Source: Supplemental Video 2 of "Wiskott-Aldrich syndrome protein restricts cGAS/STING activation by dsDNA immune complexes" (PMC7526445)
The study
The authors compare dendritic cells from normal mice and from mice lacking WASp, a regulator of actin assembly in blood-derived cells. They ask how WASp affects the handling of material taken up by the cells and their responses to DNA bound by autoantibodies.

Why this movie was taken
It is part of the description of endocytosis in living cells. It shows bone marrow-derived dendritic cells from WASp-knockout mice; the companion Video 1 shows wild-type cells. Adherent cells were given a 5 s pulse of wheat germ agglutinin coupled to Alexa Fluor 647 (WGA, shown in cyan), washed and filmed. WGA is the only marker and is used to follow endocytosis. Single panel, epifluorescence, 60x objective, 37°C, one frame every 15 s; filming began about 1 min after the pulse. The printed clock (min:s) runs from 00:00 to 39:15. No scale bar is given.

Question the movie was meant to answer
Where is the WGA label over time in cells without WASp, and what are the size, position and movement of any labelled structures?

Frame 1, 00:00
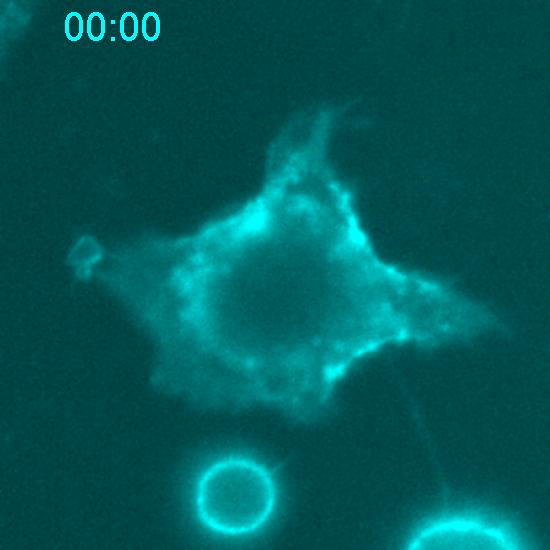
A bone marrow-derived dendritic cell lacking WASp has just had its surface glycoproteins and glycolipids tagged with WGA, a lectin that binds sialic acid and N-acetylglucosamine. Dendritic cells sample their surroundings by constantly internalising membrane and fluid, then sorting it through endosomes toward recycling or lysosomes. In blood-derived cells, WASp, activated by Cdc42 and phosphoinositides, switches on Arp2/3 to build branched actin, which can help bend membrane, free vesicles and move them inward. N-WASP and WAVE probably still support some of this here. Because the pulse was brief, the movie follows one cohort of labelled membrane.

About a minute after the pulse, much of the WGA still appears to be at the surface: it outlines the cell's tapering protrusions and is strongest along the concave margins between them, where membrane is probably folded or seen edge-on. The dim centre is probably the nucleus, which the lectin has not entered. Mottled label around it could be early endosomes or ruffled surface above and below, which epifluorescence cannot separate. I see no clearly resolved large vesicles inside yet. The neighbouring round bodies, probably unspread or dying cells, carry label as smooth rims, as expected for surface staining; a thin membrane strand runs toward one of them.

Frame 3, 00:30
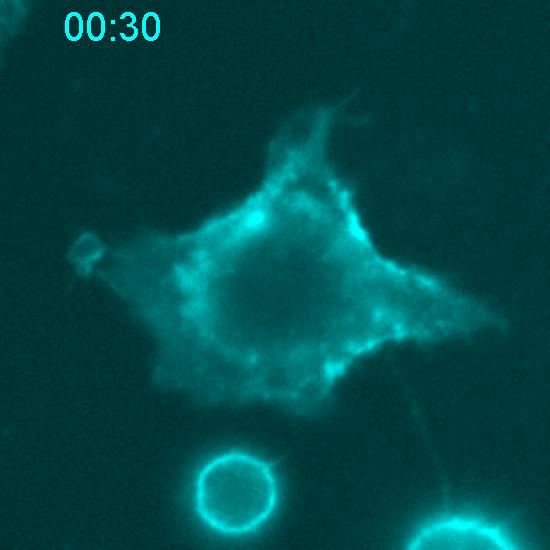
Over these 30 s the dendritic cell holds its shape, and most of the WGA-tagged membrane stays where it was, along the concave margins and in the mottled zone around the nucleus. A few small puncta stand out more clearly at the base of the tapering protrusion on the side of the membrane strand, and a beaded line of label now marks the nearby broad edge. These could be coated pits or early endosomes gathering tagged glycoproteins, since clathrin-coated vesicles typically form within about a minute, but small surface folds would look the same. None can be followed inward yet, so I would not call this uptake.

Small dim round patches persist in the cytoplasm behind that edge, with label around them. They may be vacuoles that formed before the pulse and hold little WGA, or simply gaps between membrane folds. The background outside the cell dims too, so the lower overall brightness does not show label leaving the membrane.

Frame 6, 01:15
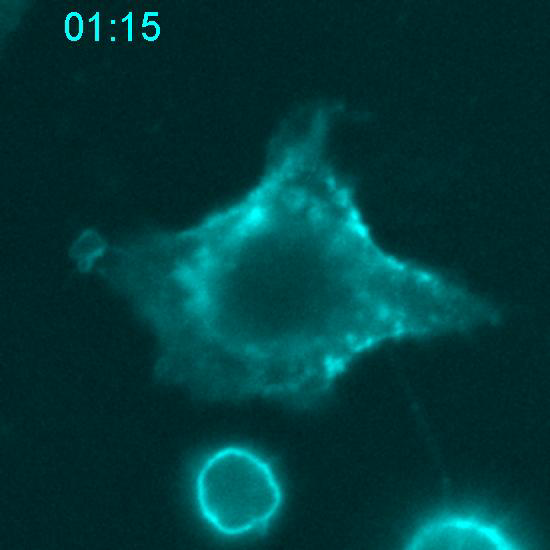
The WASp-deficient cell seems to be gathering its WGA-tagged membrane into discrete spots, probably the first step of endocytic sorting. At the base of the protrusion opposite the round cells, an arc of diffuse label divides into two rounded patches. Along the concave margin near the membrane strand, one punctum now sits just inside the beaded edge, while a neighbour slightly deeper keeps its place throughout. That persistence cannot yet separate early endosomes from surface structures: in fibroblasts, clathrin-coated pits last about a minute and flat coated plaques several minutes (PMC2731173). The puncta hardly move, so there is no visible transport toward the nucleus, and strong label remains at the margins.

The fine filament at the tip of that same protrusion persists to 01:00, then by 01:15 has shortened to a brief bright hook, which looks like retraction; a fainter, separate streak beside it stays. The smaller round cell gradually loses its circular outline and becomes dented, with a small bump. Its cortex may therefore be actively contracting, making a live, unspread cell more plausible, although dying cells also deform.

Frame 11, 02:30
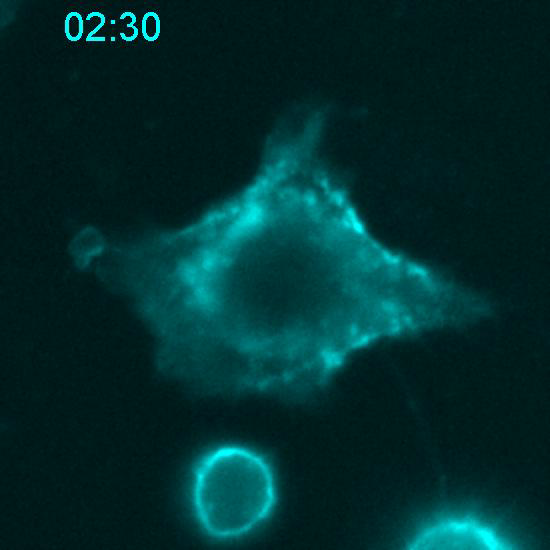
The WASp-deficient cell continues to concentrate WGA-tagged membrane into compact puncta close to its edge, as expected if cargo is collecting in early endosomes, though clustering in surface folds could look similar. Beneath the protrusion opposite the round cells, one diffuse patch sharpens into a bright punctum within about 30 s and then persists. Its neighbour keeps a faint ring-like outline, possibly a vesicle with labelled membrane around an unlabelled lumen. The line along the broad edge near the round cells also becomes more beaded. These structures barely move relative to the cell, so there is still no visible delivery toward the nucleus; cortical actin or the lack of a microtubule motor could be holding them, but this movie cannot tell which.

The smaller round cell draws in its bump and smooths its outline, which resembles bleb retraction by a contractile cortex and modestly favours a live cell. The protrusion's retracted filament does not regrow: its bright tip merges into the protrusion by about 02:00, leaving only the separate faint streak beside it.

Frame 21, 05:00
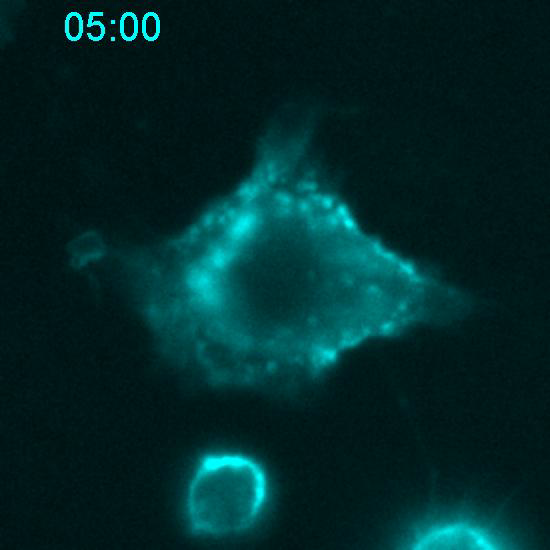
The WASp-deficient cell is now sorting much of its WGA-tagged membrane into separate compartments, most likely early endosomes. The near-continuous label on both flanks of the protrusion opposite the round cells resolves into rows of round puncta, and small spots appear in the cytoplasm between the nucleus and the strand-side protrusion. Their position away from the edge favours uptake, although folds above or below would overlap in epifluorescence. Label beside the nucleus condenses into a brighter band, perhaps a recycling or Golgi-near compartment; I cannot trace puncta into it, so delivery remains a guess.

Behind the broad edge, label now rims dark round spaces, strengthening the case for vacuoles. The strand-side protrusion dims beyond a beaded arc at its base, through thinning, retraction or loss of labelled membrane.

From about 03:15, the smaller round cell thickens its label into a cap facing the dendritic cell and flattens there. Multivalent WGA can crosslink glycoproteins that cortical actomyosin then gathers, but membrane folding could also contribute.

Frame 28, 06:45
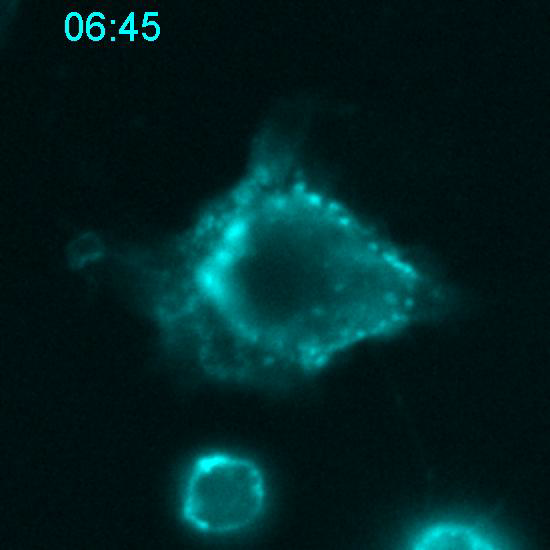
The WASp-deficient cell continues to divide its WGA-tagged membrane between edge-associated puncta and a pool beside the nucleus. That pool's three bright patches draw closer and the gaps between them partly fill, so they form a beaded crescent hugging one side of the nucleus, about a quarter shorter than at 05:00. This is consistent with endosomes clustering near the Golgi or microtubule-organising centre, although membrane over a thicker cell body could also contribute. On the flank between the far-side protrusion (opposite the round cells) and the strand-side one, label becomes a row of well-spaced puncta, and the bright spot where the broad edge meets the concave margin breaks into several smaller ones. Most stay near the edge, so I cannot say they feed the crescent. Label around the dark, vacuole-like spaces persists as a fine mesh.

The smaller round cell loses the side arm of its cap between about 05:30 and 06:00, leaving a thinner, beaded rim, while thick label remains on one shoulder and a second patch collects on the side facing away from the dendritic cell. Its tagged glycoproteins may be clustering further or starting to enter, but membrane folding and unfolding could look similar.

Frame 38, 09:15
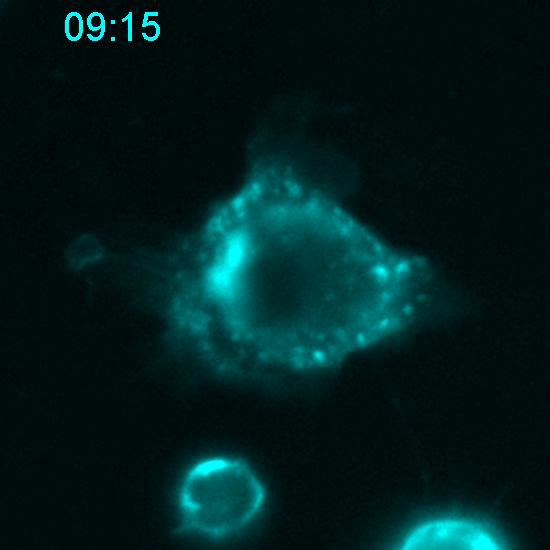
The WASp-deficient cell moves some WGA-tagged membrane inward at the strand-side protrusion. A linear row of edge puncta there bunches into a cluster by about 07:30, develops an inward arm by 08:15, and by 09:15 ends as two larger bright puncta, one set slightly deeper. This fits endosomes moving and perhaps fusing, though a collapsing membrane fold could contribute, since the row's outer end draws back more than its inner end advances. The displacement is short and stays far from the nucleus. Separately, the juxtanuclear crescent shortens into a compact patch, consistent with endosomes gathering near the Golgi; I see no puncta joining it.

Beside that bunching row, a pale rounded lobe swells from 07:00, peaks near 08:00, gains a labelled rim and is drawn in by about 09:15. That cycle suits a bleb or a folding ruffle. Others appear briefly on the concave margin at 07:30 and beside the far-side protrusion at 09:15, so the cell surface remains active without WASp.

The smaller round cell keeps its cap but develops a labelled inward spur from about 08:00, perhaps a membrane infolding or early uptake, and later a small outward projection nearby.

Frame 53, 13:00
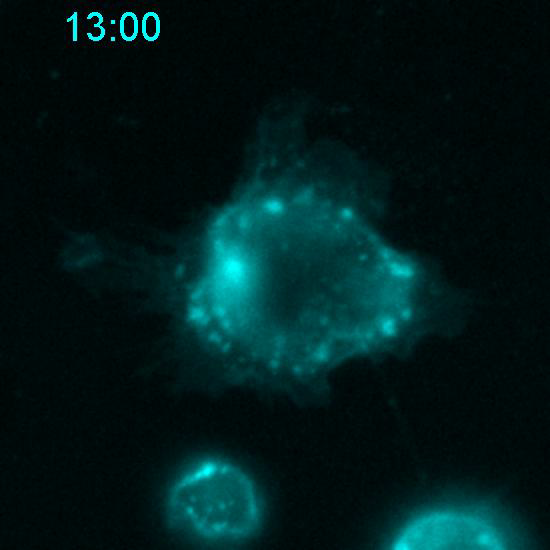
The WASp-deficient cell continues to gather WGA-tagged membrane into fewer, larger compartments near its edge. At the strand-side protrusion, the two bright puncta draw together by 10:30 and later appear as one short bar, consistent with endosomes docking or fusing. A focal shift toward the coverslip at 11:00 means structures before and after it cannot be compared directly. Within the new plane, large puncta become distinct on the flank of the far-side protrusion and below the strand-side protrusion and then hold position, suggesting local clustering or fusion. The juxtanuclear pool keeps two lobes until 10:45 and appears as a single focus in a broad haze from 11:00 on. That change comes with the refocusing, so it does not show the pool tightening, and there is still no visible delivery from the edge.

Two pale lobes flank the far-side protrusion before the shift, and the lower plane reveals thin, scalloped sheets beyond the puncta. Some of the lobes I called blebs or ruffles are therefore probably lamellae carrying little WGA. The cell can maintain spread sheets without WASp, perhaps through WAVE.

The smaller round cell loses its inward spur by 10:00, favouring a transient fold. Its newly visible central puncta could be endosomes or spots on its lower surface.

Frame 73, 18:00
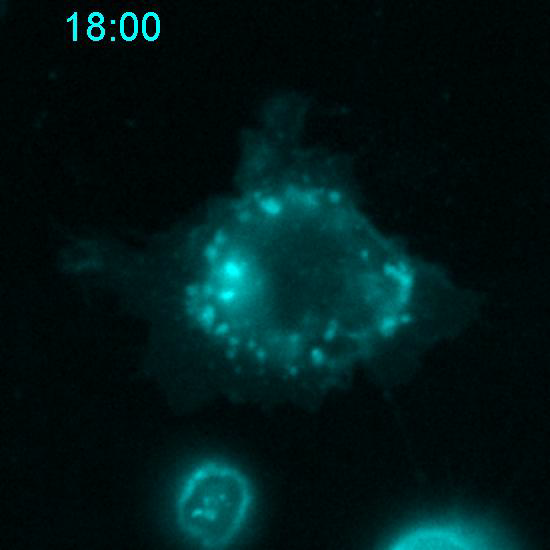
The WASp-deficient cell now shows a second WGA-rich compartment beside the nucleus. A small punctum is first resolved apart from the juxtanuclear focus at 14:30, when focus sharpens slightly. By 18:00 it lies about a sixth closer to the focus, but it stands out from its surroundings only slightly more than at 15:00. It is therefore more likely an existing endosome that came into view and shifted a little than one filling with new cargo; I cannot trace its origin. At the strand-side protrusion, the short bar becomes branched and then a beaded arc, suggesting clustered or tubulated endosomes rather than one completely fused vesicle.

Thin lamellae advance from the broad edge and fill the adjoining concavities, enlarging the cell's footprint by roughly a tenth, while the sheet beside the far-side protrusion narrows. Branched actin driven by WAVE is a likely source. The puncta stay behind, so my "edge" puncta mark the thicker cell body's margin rather than the cell's true border.

The smaller round cell thins its cap from about 15:00, leaving a nearly even rim by 18:00, and its central puncta gather into a short cluster, consistent with internalisation, though focus could contribute.

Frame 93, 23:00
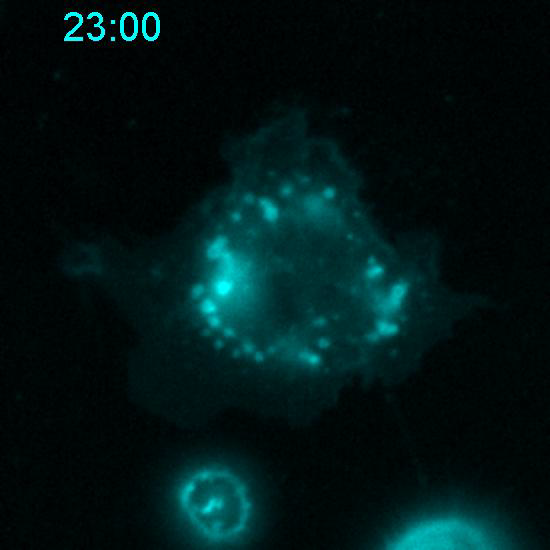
The WASp-deficient cell keeps reorganising its endosomes locally rather than clearing them from the cell-body margin. At the strand-side protrusion, the beaded arc splits from about 20:30 into three groups, the uppermost settling slightly inward. That fits clustered endosomes separating, perhaps pulled along microtubules, and weakens my suggestion of fusion. Elsewhere puncta remain strung around the cell body as rounder, better-separated spots, so many compartments are still peripheral more than 20 min after the pulse.

Beside the nucleus, the two foci trade prominence: the upper one dominates until about 20:30, then blurs into a band while the lower brightens. Membrane exchange or fusion is possible, but so is vertical movement, so I would no longer read the lower focus's brightening as delivery.

Lamellae spread further from the broad edge and from the concave margin beside the strand-side protrusion, whose tip narrows to a spike; protrusion and retraction therefore coexist without WASp.

The small round cell's rim becomes beaded and its central cluster brightens, strengthening the case for uptake.

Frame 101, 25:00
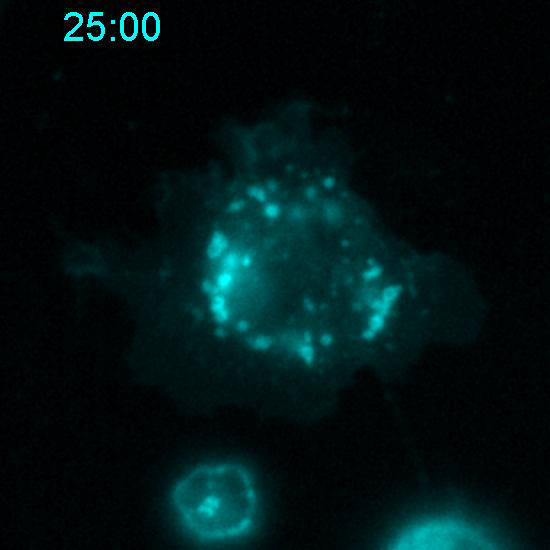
The WASp-deficient cell regroups its peripheral endosomes, so the splitting I described at the strand-side protrusion was partly reversible. The lower two of its three groups draw together from about 23:45 and form one beaded bar, while the upper stays separate. Visible beads favour docked or tethered endosomes over complete fusion. Puncta along the broad edge and the neighbouring flank also crowd into fewer, larger clusters.

Beside the nucleus, the compact focus stretches into an oblique streak by 24:15, suggesting tubulation or compartments sliding past one another. By 25:00 it resolves into several puncta, but sharpening throughout the cell suggests a focus change, so I would not call this fission or new delivery.

The spike at the strand-side protrusion gives way to a broad, rounded lamella by 24:45. From 23:45 another thin sheet spreads between the far-side protrusion and the knob-tipped one, which points away from the strand side. Actin assembly without WASp, probably through WAVE, can therefore still rebuild the leading edge within about a minute, while the bright endosomes remain behind it.

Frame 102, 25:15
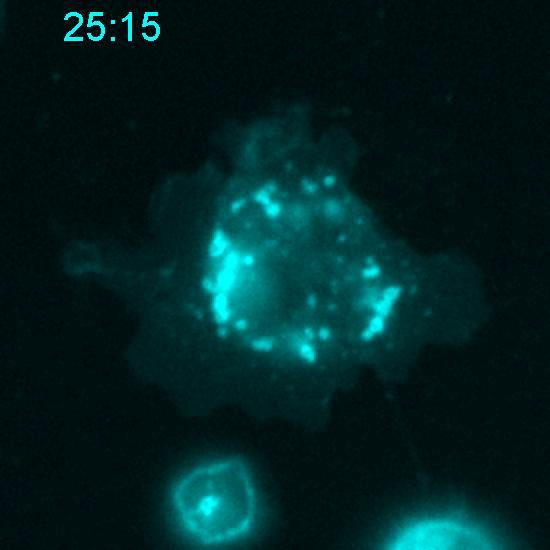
The WASp-deficient cell keeps its endosomes almost in place over these 15 s while its thin edge remodels quickly. Beneath the far-side protrusion, an elongated WGA-tagged compartment and its round neighbour come into contact and form a short chain. Near the broad edge, a small punctum separates from a larger cluster and sits closer to the next punctum. These short steps fit endosomes jostling, docking or being tugged along microtubules, but neither shows fusion or delivery to the nucleus. The cell and background brighten together in one step, so the display or exposure probably changed; the stronger signal is not new uptake. The brightest label is now clipped, so the apparently continuous juxtanuclear streak is not good evidence of fusion.

The sheet between the far-side and knob-tipped protrusions gains a smooth, lobed front. Brightening helps reveal it, but its changed outline suggests continuing WASp-independent actin assembly.

The smaller round cell, already angular, shifts its corners, probably through uneven cortical tension or local adhesion, while its central cluster stays put.

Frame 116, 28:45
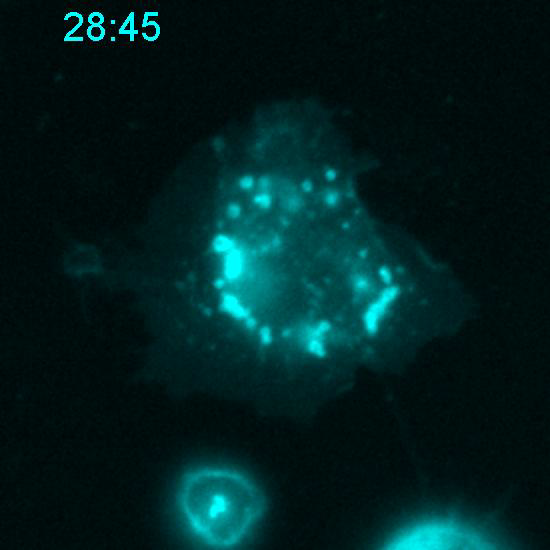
The WASp-deficient cell keeps exchanging and separating endosomes locally, without clearing them from the cell-body margin. Beneath the far-side protrusion, the chain I suspected of docking stretches to a bridge by 27:00 and has parted into round puncta by 27:15, so that contact did not end in lasting fusion.

The juxtanuclear streak also separates into a compact bright body, whose brightest parts are clipped and hide inner structure, and a string that draws clear of it by 28:45. Beside them a ring around a dark lumen is visible from 25:15 and rounds up by 27:00. The ring suggests a large vesicle with WGA on its limiting membrane, though clustered small endosomes could mimic it. A small punctum touches the bright body's inner side from 25:45, leaves it by 27:00 and later gives way to a faint beaded trail pointing inward, possibly a tubule or vesicles pulled along microtubules.

At the strand-side protrusion, the bar looks smoother and the upper group shifts outward toward it, so traffic is not uniformly inward. The lamella there loses its rounded front, then re-forms an angular edge with a fold, while sheet fills the gap between the far-side and knob-tipped protrusions. The small cell keeps changing outline, and its central label condenses into one compact body.

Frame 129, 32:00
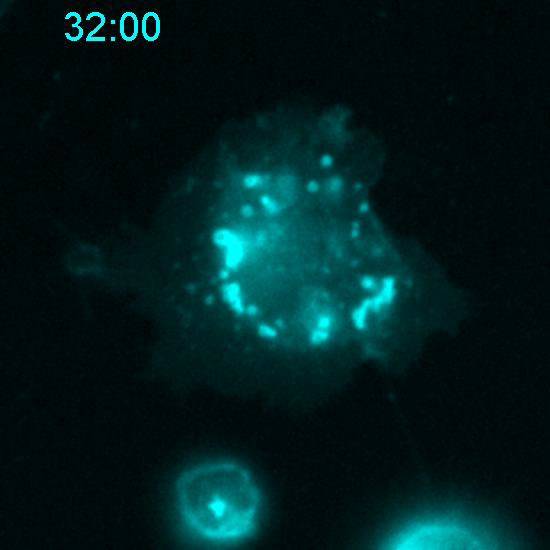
The WASp-deficient cell continues to cluster its WGA-positive endosomes where they already lie, about half an hour after the pulse. At the strand-side protrusion, the upper group meets the bar by about 29:45 and forms one stepped, beaded arc from 30:30 onward. The retained bends favour docking over complete fusion, as does the earlier splitting of these groups. The Y-shaped cluster at the broad edge instead resolves into two compact puncta.

The ring beside the juxtanuclear body joins it as a hook, yet its dark lumen is still visible at 32:00. This persistence strengthens the case for a large vesicle over chance overlap. The inward beaded trail fades into haze, so it gives no evidence of delivery.

The sheet between the far-side and knob-tipped protrusions folds at 29:45 and later loses its angular edge. A rounded lamella fills the concavity beside the far-side protrusion, whose tip forms a ruffle that gathers label. The small cell briefly elongates from 31:00 to 31:45 but keeps its central cluster, consistent with a contractile cortex.

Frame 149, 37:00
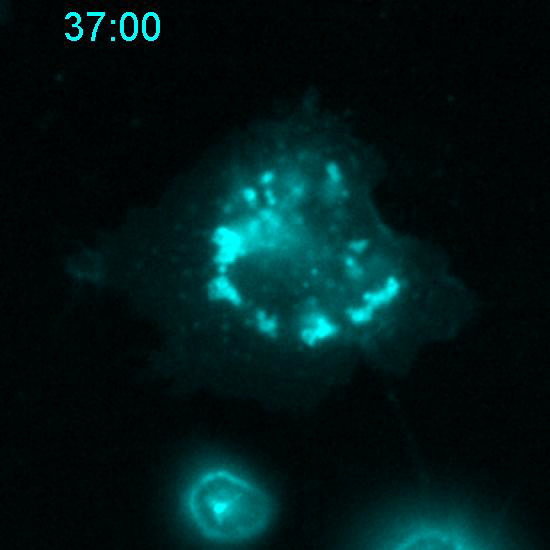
The WASp-deficient cell moves some WGA-tagged endosomes inward but keeps most at the cell-body margin. From about 33:00, small puncta beside the concave edge between the far-side and strand-side protrusions leave it one after another, drift along the flank and inward, and gather by 36:15 around a punctum already lying deeper. The shift is less than a tenth of the cell body's width. Since the edge does not follow, this is better evidence for inward traffic, possibly dynein-driven, than the shorter shifts seen before.

The strand-side arc straightens, sheds its end nearest the broad edge by 33:00 and regains it by about 35:00 as a beaded bar, again suggesting reversible docking. Beside the nucleus, the ring's dark lumen stays recognisable throughout while neighbouring label packs against it into a lumpy cluster, so the vesicle persists rather than merging. Label also spreads along one side of the nucleus, perhaps a Golgi-near pool. The blended puncta at 37:00 may partly reflect a focus shift.

The strand-side lamella sharpens to a point by 35:15, then broadens into lobes, and the ruffle at the far-side protrusion is replaced by a spike, so WASp-independent remodelling continues.

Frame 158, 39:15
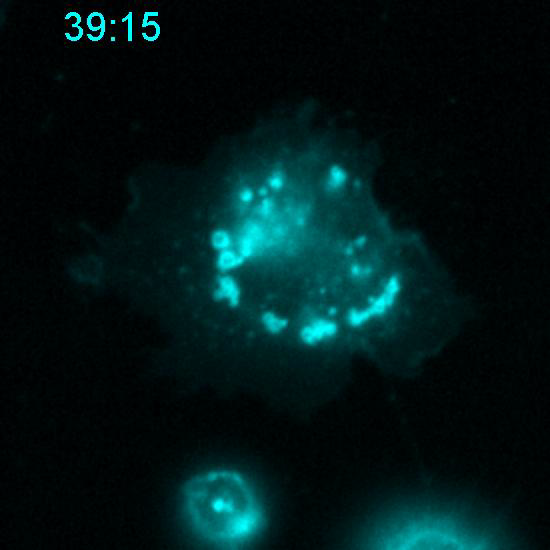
The WASp-deficient cell ends the movie with much of its WGA in large vesicles and clusters around the cell-body margin. The ring-like vesicle beside the nucleus, whose dark lumen has persisted inside the lumpy cluster, rounds up from about 38:00 and draws away from its neighbour. That neighbour shows a dark lumen of its own from about 37:30, clearest by 39:00. Sharper focus, and fading of label that had been clipped by the display, may help reveal this second ring, but their shape and separation favour swollen endosomes or macropinosomes with WGA on the limiting membrane.

The strand-side bar closes into a continuous arc without moving inward, while the small inward group splits into separate puncta and gets no closer to the nucleus. Some cargo therefore moves, but there is no wholesale clearance after about 40 min; whether WASp loss causes this needs the wild-type movie.

Lamellae still ruffle: the strand-side sheet gains a labelled, folded rim from about 38:15, and another spreads between the far-side and knob-tipped protrusions. The small cell gathers label into a new rim patch by 39:00, probably a fold or renewed capping.

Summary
Dendritic cells internalise surface membrane and sort it through endosomes; WASp normally helps build the branched actin that assists this. In this WASp-deficient cell, WGA begins at the surface, strongest along concave margins (00:00). By 05:00 much of it is in small puncta, probably early endosomes, with a band beside the nucleus. By 18:00 there are fewer, larger puncta around the thick cell body, plus two bright juxtanuclear foci. Clusters then repeatedly join and separate, so docking is better supported than lasting fusion. From about 33:00 to 36:15 a few small puncta move a short way inward. By 39:15 label is in large clusters, two ring-like vesicles, one traceable since 25:15, and haze beside the nucleus.

Comparing distant frames, the ring of clusters tightens: the area it encloses falls by roughly an eighth from the first minutes to 18:00 and by a further quarter by 39:15. My notes understated this slow inward shift, although reshaping of the thick cell body could contribute. Thin lamellae meanwhile spread beyond the endosomes, enlarging the footprint by about 15% between 13:00 and 25:00, so substantial actin-dependent remodelling probably continues without WASp.

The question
This movie answers the question partly. Without WASp, WGA passes from the surface (00:00) to small puncta (05:00), then to larger compartments (18:00, 25:15) and clusters or rings (39:15). Most lie around the cell body, well inside the true cell border, with a changing pool beside the nucleus. Movement is mostly short and local, with slow net inward displacement and one clearer inward episode (33:00 to 36:15). Absolute sizes cannot be given without a scale bar. Epifluorescence, focus changes (11:00, 25:00), clipped bright label after 25:15 and the lack of compartment markers leave early uptake and endosome identity uncertain. In the companion wild-type movie, the main cell's label ends in smaller, mostly separate puncta scattered through the cytoplasm; after 31:00 the median labelled patch here is two to three times larger in area. That fits larger or more clustered endosomes without WASp, but it compares one cell with another, clipping enlarges bright patches, and I did not compare speeds.

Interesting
1. Endosome clusters join and separate, notably at the strand-side protrusion (20:30 to about 35:00). They may be tethered, or WGA may crosslink their cargo. I am fairly sure of the regrouping, less of the cause. Super-resolution imaging with Rab5, EEA1 and LAMP1, and a less crosslinking surface label, would test this.

2. Large endosomes stay out of the spreading lamellae (18:00 to 39:15). Thin sheets or dense actin could exclude them, while WAVE-driven Arp2/3 supports protrusion. The separation is clear; the mechanism is a guess. Imaging actin and microtubules, then inhibiting Arp2/3 or depleting WAVE, would test it.

3. The smaller round cell caps its label by about 05:00, thins the cap from 15:00 and has a nearly even rim and a central cluster by 18:00. This could be crosslinked glycoproteins gathered by actomyosin, then internalised. Central puncta are already visible at 11:00, before the cap thins, so I am moderately confident of uptake, but not that the cap supplied it. Confocal stacks, removal of surface WGA with competing sugar and myosin II inhibition would test this.

